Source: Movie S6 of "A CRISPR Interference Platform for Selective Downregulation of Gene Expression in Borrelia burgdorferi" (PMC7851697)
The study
The authors build an IPTG-inducible CRISPR interference system (dCas9 plus a guide RNA) for the Lyme disease spirochete B. burgdorferi and test it on genes for motility, cell shape and division.

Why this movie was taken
It is one of several movies of strain CJW_Bb313, which carries dcas9 and a guide RNA against flaB (flagellin, the main component of the periplasmic flagella) on one shuttle vector. The cells were most likely grown with 0.1 mM IPTG for 2 days to induce dcas9; the movie number and condition are inferred from file order and the text. Live cells in liquid were imaged by darkfield microscopy with a 40x objective; contrast appears inverted, so the cell is dark on a white background. There is no fluorescent marker. Single panel, 100 frames; the printed clock runs from 00.000 to 19.800, apparently seconds (about 0.2 s per frame). A scale bar is drawn but its length is not given here.

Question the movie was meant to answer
What shape does the cell have under this treatment, and does it move, how, and in which parts?

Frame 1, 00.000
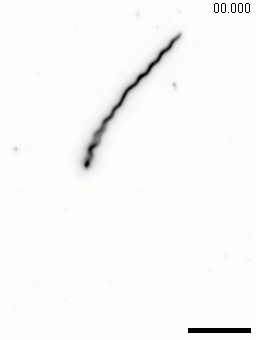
The system is a single *Borrelia burgdorferi* cell, whose motor is also its skeleton. In this spirochete, bundles of periplasmic flagella are anchored near both poles and wind around the cell cylinder beneath the outer membrane, normally overlapping toward midcell. They bend the body into a flat wave, and rotation of their motors sends that wave along the cell to drive swimming. Mutants lacking FlaB are rod-shaped and nonmotile [PMC5595309]. Here dCas9, probably induced for two days, should block *flaB* transcription without removing filaments already built. Growth and division would dilute those filaments, perhaps leaving some cell regions with flagella and others without, so the test is where shape and movement survive.

This cell is not a perfectly smooth rod, but it has largely lost the normal flat wave. Along most of its length it carries only shallow, regular undulations, several-fold lower and more closely spaced than the wave of a swimming cell in another movie of this study, with a straighter stretch at midcell. Cells in a further movie of the study show the same shallow undulation without any fast motion, so it is weak evidence for working flagella; viewing angle can also change wave height. Toward one pole the body is smeared and doubled while the rest stays crisp, suggesting that this end moved during the exposure, perhaps under a residual flagellar bundle; local defocus or overlapping cell material could look similar. One frame cannot show whether the cell swims.

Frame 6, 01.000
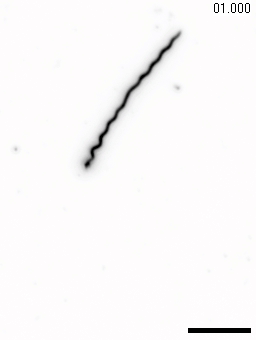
The cell is flexing in only one region, near one pole, without swimming. The smeared, doubled stretch there resolves into a single crisp wavy body within 0.2 s, then blurs and sharpens twice more by 01.000. This supports rapid bending within single exposures and argues against the fixed defocus or overlapping material I considered earlier. The long axis of the cell loses about a third of its bow over this second, but does so gradually and not in step with the blurring.

The simplest explanation is that residual periplasmic flagella at this end still turn in bursts or switch direction, though 0.2 s sampling cannot give the true beat rate. Thermal jitter is less likely, because it should not so selectively smear this segment. The rest of the cell keeps its bends in nearly the same places, with no clear travelling wave, so it has shape without obvious drive. Both poles stay nearly in place; the one beside the flexing segment may be stuck to the glass, so lack of swimming alone does not prove that flagellar drive is lost.

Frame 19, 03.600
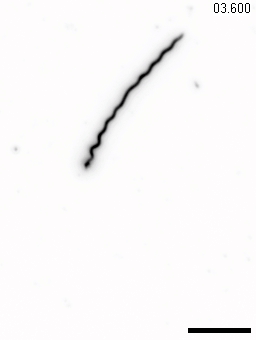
The active half of the cell makes one more burst of bending and then goes quiet, which separates the flagella's two jobs of moving the cell and shaping it. Smearing sits close to the active pole at 01.400 and reaches almost to the straighter midcell stretch by 01.800. At 02.000 nearly this whole half is smeared and doubled, tight polar bends included, and by 02.200 it is crisp again. The drive therefore covers more of this half than I described earlier, although a smear that widens toward midcell cannot show whether a bend travels that way.

From 02.200 to 03.600 the cell is crisp, and the bends sit nearly where they were before, deepest beside the active pole. Stalled or paused motors on a residual bundle would explain this, because filaments can hold a wave without rotation: paralysed *motB* mutants keep a flat wave near the cell ends but not in the middle [PMC5595309]. The opposite half keeps only the shallow undulation and is undriven, so it may have few filaments, or idle ones. The axis becomes clearly more bowed during the burst and stays so, while the far pole shifts a little and the active pole stays put, probably tethered.

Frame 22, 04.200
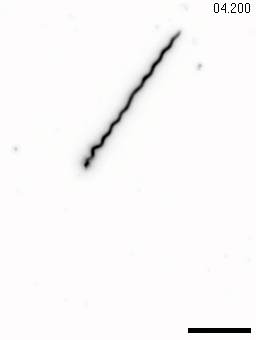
The cell releases the bow in its long axis and straightens within about 0.6 s, keeping its small bends. It has started to straighten by 03.800; at 04.000 the middle of the body smears as it sweeps sideways, while the bends near the tethered pole and most of the opposite half stay sharp. By 04.200 the body is crisp and nearly straight, with the undulations and the straighter midcell stretch in nearly the same places along it.

Bowing of the whole axis is therefore separable from the flagellar wave. Probably a change in motor torque let the cell wall and residual filaments spring back, though local fluid flow could also push a cell held at one end. The untethered pole shifts only slightly, as straightening would cause, so there is no swimming. Some earlier smearing that I credited to bundle rotation may also have been such a sweep, so blur toward midcell is weak evidence for drive there.

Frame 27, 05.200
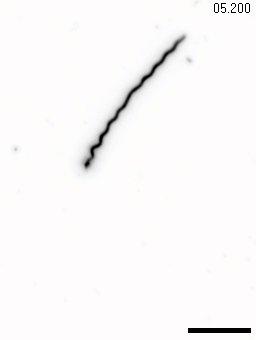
The cell bows again without a visible burst of beating, so axis curvature need not follow fast flagellar motion. The bow begins to return at once, recovers about a third of the change by 04.600, and deepens steadily to 05.200. The free half swings sideways as a nearly rigid piece, and the new curvature forms between the tight bends beside the tethered pole and midcell, slightly more of it in the tethered half than around the straighter midcell stretch. Both halves stay crisp and keep their bends in nearly the same places, with no travelling wave or net swimming.

The bending is thus spread out and does not point to a hinge. A cell held at one pole should bend most on that side, because forces on the free part act there through a longer lever; a flexible midcell where residual bundles no longer overlap could add to it, but the movie cannot show the filaments. Slow motor torque or thermal bending of a long, flexible cell could supply the force. Uniform fluid flow is less likely, because a nearby free particle drifts roughly opposite to the free pole, while another particle stays fixed, which argues against stage drift.

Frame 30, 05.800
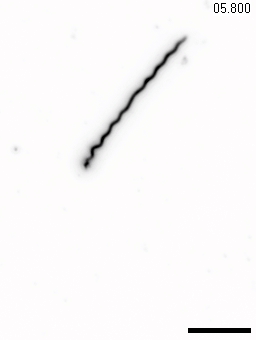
The cell unbends again, this time gradually and without a visible beating burst, so its axis bows and straightens reversibly while its small wave stays locked in place. From 05.200 to 05.800 the tethered half and the midcell stretch lose about equal amounts of curvature as midcell shifts sideways. The half beside the tethered pole turns slightly about that pole, while the free pole moves less than midcell. Both halves stay crisp, their bends keep nearly the same spacing, and the tight bends next to the tethered pole persist, so there is still no travelling wave or swimming.

Straightening over the same broad region that bent fits a flexible cell held at one end, without needing a special hinge. Elastic recoil of the cell wall and residual filaments, slowed by viscous drag, could account for it, although thermal bending or slow motor torque remains possible. Since the 03.800–04.200 release was quicker and smeared midcell, straightening speed varies, perhaps because motor torque sometimes adds to recoil.

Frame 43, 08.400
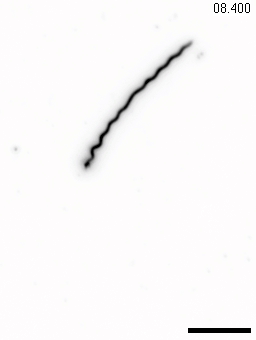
The cell bows a third time, slowly and with no beating burst, and this clip shows that the flexible part is the tethered half together with midcell. The bow grows from about 06.000, in steps, to about 08.000 and then holds. The free half swings through several degrees as a nearly rigid piece, adding no curvature of its own; the tethered half takes the larger share of the new bend just beyond the tight bends, and the straighter midcell stretch takes the rest. The bends on both sides keep their places, including the tight ones next to the tethered pole, so residual filaments may be holding a static wave there while the cell still fails to swim.

The frames are all crisp and the bow takes about 2 s to build, unlike the rapid smearing at the start. Thermal bending is plausible, since a small particle near the free pole also wanders back and forth, and a cell held at one pole should bend most toward that end. Slow motor torque or weak local flow remains possible, especially because the cell deepens its existing curve rather than bending the other way.

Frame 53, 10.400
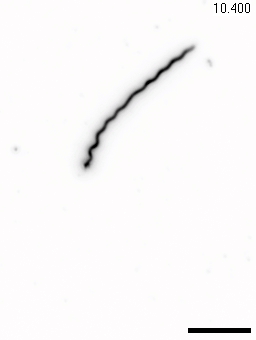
The cell bows further without beating, and nearly all the new bending falls in the half beside the tethered pole. Its axis changes little until about 09.000, then curves slowly, most clearly by 10.400. The tethered half bulges sideways and the segment next to that pole turns about its attachment, while the free half swings as a fairly straight piece, its pole shifting only slightly.

Midcell adds no curvature here, which argues against a special soft hinge there. The tethered half yields even though its tight bends persist, so residual filaments could hold those short bends while the cell body as a whole still flexes.

The frames are crisp and the bends, including the kink in the free half, keep their places, so there is still no travelling wave or swimming. Thermal bending of a long tethered cell fits this slow pace. Local flow or slow motor torque remains possible, since a nearby free particle also drifts in roughly the free pole's direction overall.

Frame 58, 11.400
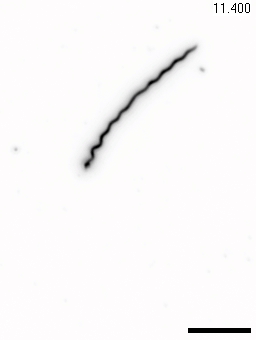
The cell's tethered half briefly moves again, and about two fifths of the bow there is released within about 0.4 s. At 10.600 the segment beside the tethered pole smears and doubles, with one outline bowed at least as much as before and a fainter one lying on the straighter side, while midcell and the free half stay sharp. By 10.800 this segment is crisp and straighter. It changes little through 11.400, and the cell as a whole keeps about three quarters of its bow.

The doubled outline suggests a quick snap between two shapes within one exposure. Slow loading followed by fast, local release fits residual flagella at this end switching direction or restarting, with recoil of the wall and filaments adding to it. This makes motor torque more likely than my 10.400 note allowed, although brief slippage at the attachment could also free stored bending. The tight bends reappear in nearly the same places and the free pole barely shifts, so this localized movement still produces no swimming.

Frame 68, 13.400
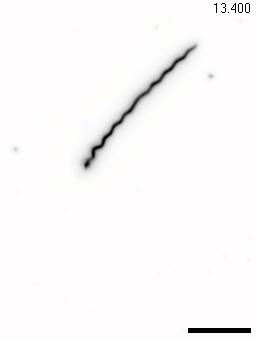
The cell's tethered half snaps once more, and about a second later the whole cell lets go of nearly half its bow without a burst. The tethered half first bows slowly again until 12.000. At 12.200 it smears and splits into two outlines from the tight bends toward midcell, much as at 10.600, and by 12.400 it is crisp and straighter. This second cycle of slow bowing and fast local release makes intermittent turning of residual flagella at this end more likely than a one-off slip of the attachment.

The whole-axis bow then stays nearly steady until 13.000 and falls mostly by 13.400. Midcell and the tethered half move sideways toward the line joining the poles, while both poles stay nearly in place. The segment beyond the tight bends softens slightly at 13.000 but shows no doubled outline, so this release is gentler.

Elastic recoil of the cell wall and residual filaments fits the later release, with or without a small change in motor torque. Uniform flow is a poor explanation, because the nearby free particle drifts mainly before 13.000. A bowed cell rolling about its long axis could also look straighter, though its bends change little. The free half stays sharp throughout and the cell does not swim.

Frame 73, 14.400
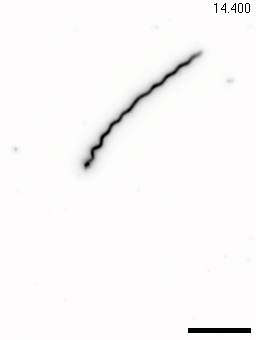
The cell starts to bow again almost as soon as it has straightened, again without a beating burst. From 13.600 to 14.400 the free half turns steadily as a nearly rigid piece and its pole swings sideways. The tethered half bulges slightly the opposite way, so curvature builds through midcell and into that half. The body stays crisp and its bends keep their places, including the tight ones beside the tethered pole, so there is still no travelling wave or swimming.

Each bow has formed toward the same side, which hints at a preferred curvature, perhaps from an uneven wall or residual filaments that do not run the whole length. A slightly bowed shape may therefore be the resting one, which makes my reading of the 13.400 straightening as elastic recoil less secure. Thermal bending around such a shape fits the slow pace. Weak flow could add to this, since the nearby free particle drifts in roughly the free pole's direction.

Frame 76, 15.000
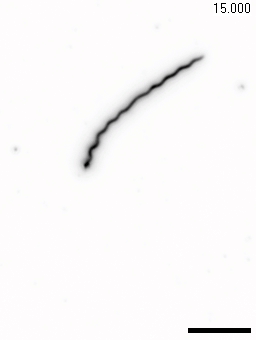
The cell keeps bowing toward the same side, and most of the new curvature now falls between the tethered pole and midcell. The change is small by 14.600 and clearer by 15.000: the tethered half bulges sideways and its polar segment turns about the attachment, while the free half pivots the opposite way as a nearly rigid piece and midcell barely moves. This again argues for compliance along the tethered half rather than only at a midcell hinge.

The tight bends beside the tethered pole keep their order but look shallower by 15.000. My earlier picture of a locked wave there is therefore too strict. Local rolling of the body could flatten the bends in projection, or a change in motor torque on residual flagella could relax them. The slightly paler tethered half and midcell may reflect tilting out of focus. No travelling wave, smeared beating or swimming appears. The free particle drifts in roughly the free pole's direction, so weak flow may contribute, but uniform flow does not readily explain the opposing bulge.

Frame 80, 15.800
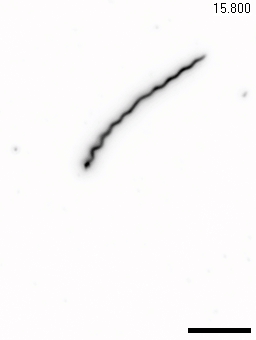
The cell begins releasing its bow from the tethered end, and renewed local motion suggests that residual flagella there are turning again. By 15.200 the tight bends beside the tethered pole are deep again and the segment next to them has shifted toward the inside of the bow. The free half is still swinging, so for a moment the bend moves into midcell and the cell as a whole is no straighter; the overall bow falls only afterwards, through 15.800. The free half keeps its bends and its pole barely moves.

The flattening at 15.000 was therefore brief and reversible, as expected if this end rolled slightly or motor torque changed. From 15.400 the body softens just beyond the tight bends, and at 15.600 and 15.800 it is smeared there, while the rest stays fairly sharp. Fast bending within each exposure would do this, probably from a motor burst, although local tilt out of focus could too.

The order, pole first and the rest later, favours a local trigger with elastic recoil following. Flow may help, since the free particle drifts broadly toward the side midcell moves to. The cell still does not swim.

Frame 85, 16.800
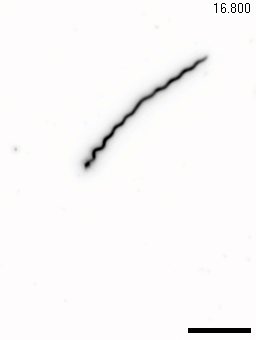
The cell's tethered half keeps flexing and then snaps straighter, repeating the fast local releases seen at 10.600 and 12.200. Through 16.400 the body just beyond the tight bends stays smeared in every frame, most clearly at 16.000, while its overall bow changes little. At 16.600 the smear extends from those bends almost to midcell, with a fainter outline on the outside of the bow beside the main body. By 16.800 this half is crisp, darker and straighter, its tight bends shifted toward the inside of the bow.

A third such snap in the same region makes residual flagella restarting or switching direction there more likely, with elastic recoil following, though brief slippage of the attachment remains possible. The smearing that leads up to it lasts about a second and is nearly as strong as in the bursts at the start, so sustained motor activity explains it better than slight tilt out of focus. The free half stays sharp and its pole shifts only slightly, so the motion does not spread along the whole cell or produce swimming.

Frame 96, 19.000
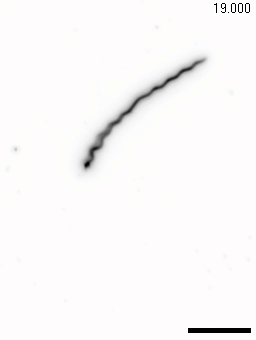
The cell's tethered half now switches back and forth repeatedly, as expected if residual flagella near that pole are working in short bursts. It bows within 0.4 s by 17.200, with the polar segment turning toward the outside of the bow and its tight bends shallower, and is straight again by 17.400. From 17.800 the body just beyond the tight bends is smeared or doubled in most frames, clearly at 17.800, 18.000, 18.400, 18.800 and 19.000, and nearly crisp in between at 18.200 and 18.600. The bow deepens by 19.000.

Bowing can therefore be as fast as release, so the slow-loading, fast-recoil sequence I proposed at 11.400 is not general. Elastic recoil alone would not readily drive both directions; motors starting, stopping or reversing could, although slippage at the attachment may contribute.

The smear keeps returning to the same short stretch. At 18.800 midcell and the adjoining part of the free half also blur, but with no sign of beating in the frames before or after, so that part was probably swept sideways by the active end, as midcell was at 04.000. The free pole shifts only slightly. Any surviving drive therefore seems confined to the tethered end, probably by a short or sparse flagellar bundle, and produces no net swimming.

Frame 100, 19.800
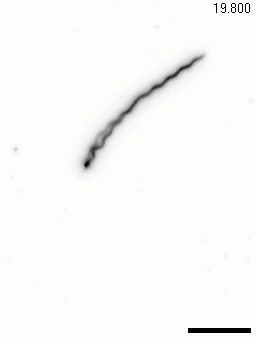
The cell's tethered half ends the movie still switching on and off, as expected of residual flagella working intermittently at that pole. The smear has nearly cleared by 19.200, a faint outer outline appears beside the tight bends at 19.400, and the body is crisp again at 19.600. At 19.800 two wavy outlines run from the tethered pole almost to midcell, crossing near the tight bends. The tight bends are therefore not locked during bursts.

The doubling could be a single snap, but a segment that rolls or swings back and forth would also leave two outlines by lingering at its extremes, so my 11.400 reading of doubling as one snap was too specific. Slippage at the attachment remains possible.

The free half softens slightly at 19.400 but shows no second outline; it keeps its bends and turns only slightly. Over these 20 s the cell keeps its shape throughout, with tight bends at the tethered pole and shallow undulations elsewhere, but beats in only one half and never swims. Uneven loss of flagellar function is probable, though tethering could itself prevent swimming.

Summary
In *B. burgdorferi*, periplasmic flagella rotate beneath the outer membrane and both bend the cell and propel it. Here dCas9 probably blocks new *flaB* transcription, so older filaments may be diluted unevenly by growth.

The cell has one or two tight bends beside one pole, which stays fixed, probably stuck to the glass; elsewhere it shows only shallow undulations, with a straighter stretch at midcell. Fast beating is confined to the half beside the fixed pole. It smears in bursts at 00.000–02.000, snaps at 10.600 and 12.200, and is active repeatedly from about 15.400 to 19.800. Residual flagella working intermittently there are the likely cause.

Between bursts the whole axis bows and straightens over about 0.4–2 s, for example at 03.800–05.800 and 13.000–15.000, always toward the same side. Most of this bending lies in the tethered half, with some at midcell, as expected of a cell held at one end. The free half pivots as a fairly rigid piece, and its pole has moved about a fifth of the cell length by 15.000. Thermal bending or slow torque could explain it; uniform flow is a weaker explanation, because a nearby particle's steps do not follow the free pole's. The cell never swims.

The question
The movie answers this partly. The cell is nearly rod-like for most of its length, with shallow undulations, a straighter midcell and a gentle long bow, and it keeps deeper bends only at the tethered pole; 05.200 and 11.400 show this best. A swimming cell in another movie of this study has a wave several-fold deeper along its whole body. This cell moves without travelling: the half beside the fixed pole flexes or rolls fast and intermittently, smeared at 00.000 and doubled at 12.200 and 19.800, while the free half mostly stays crisp and swings slowly (compare 00.000 with 15.000), apart from one brief sweep at 18.800.

Whether the lack of swimming and the one-sided motion come from *flaB* knockdown is not answered. The fixed pole alone could prevent swimming, 0.2 s sampling cannot resolve the beat, and one cell without a matched uninduced control or a flagellar marker cannot show FlaB loss. Cells in another movie of the study have the same shallow undulation and show no bursts, so that undulation does not prove that flagella remain.

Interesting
1. Fast motion and the deepest bends share one end. Older flagella may stay with one pole through division, leaving the other half with few filaments or inactive motors. Another cell in the study likewise has a deep wave at one pole only. Even paralysed *motB* flagella hold a flat wave near the cell ends [PMC5595309], so the bends report filaments and the bursts report rotation. The asymmetry is clear; the cause is a guess, since tethering falls on the same half. Test by pulse-labelling old poles, then imaging motion and cryo-electron tomography of both ends.

2. The active half may switch between two shapes, with deep tight bends (05.200, 11.400) and shallower ones with a larger bow (15.000, 17.200); 19.800 may superimpose both. Motor reversal or rolling about the long axis could do this. Confidence is low to moderate, because the shallow shape appears in only two slightly softened frames and, in crisp frames, bow size varies continuously while bend depth hardly changes. Test with millisecond imaging, a bead on the cell surface, and *cheA* mutants.

3. The straighter stretch sits at the exact middle of the cell, where one bend spacing is about 1.6 times the usual, and the cell is nearly twice as long as the swimming cell. Flagellar bundles may no longer overlap there, or a division site may be forming, since midcell is the main zone of wall growth and becomes the division site [PMC13393453]. The stretch is clear, its meaning uncertain. Test with tomography, labelled FtsZ and fluorescent D-amino acids over induction time.

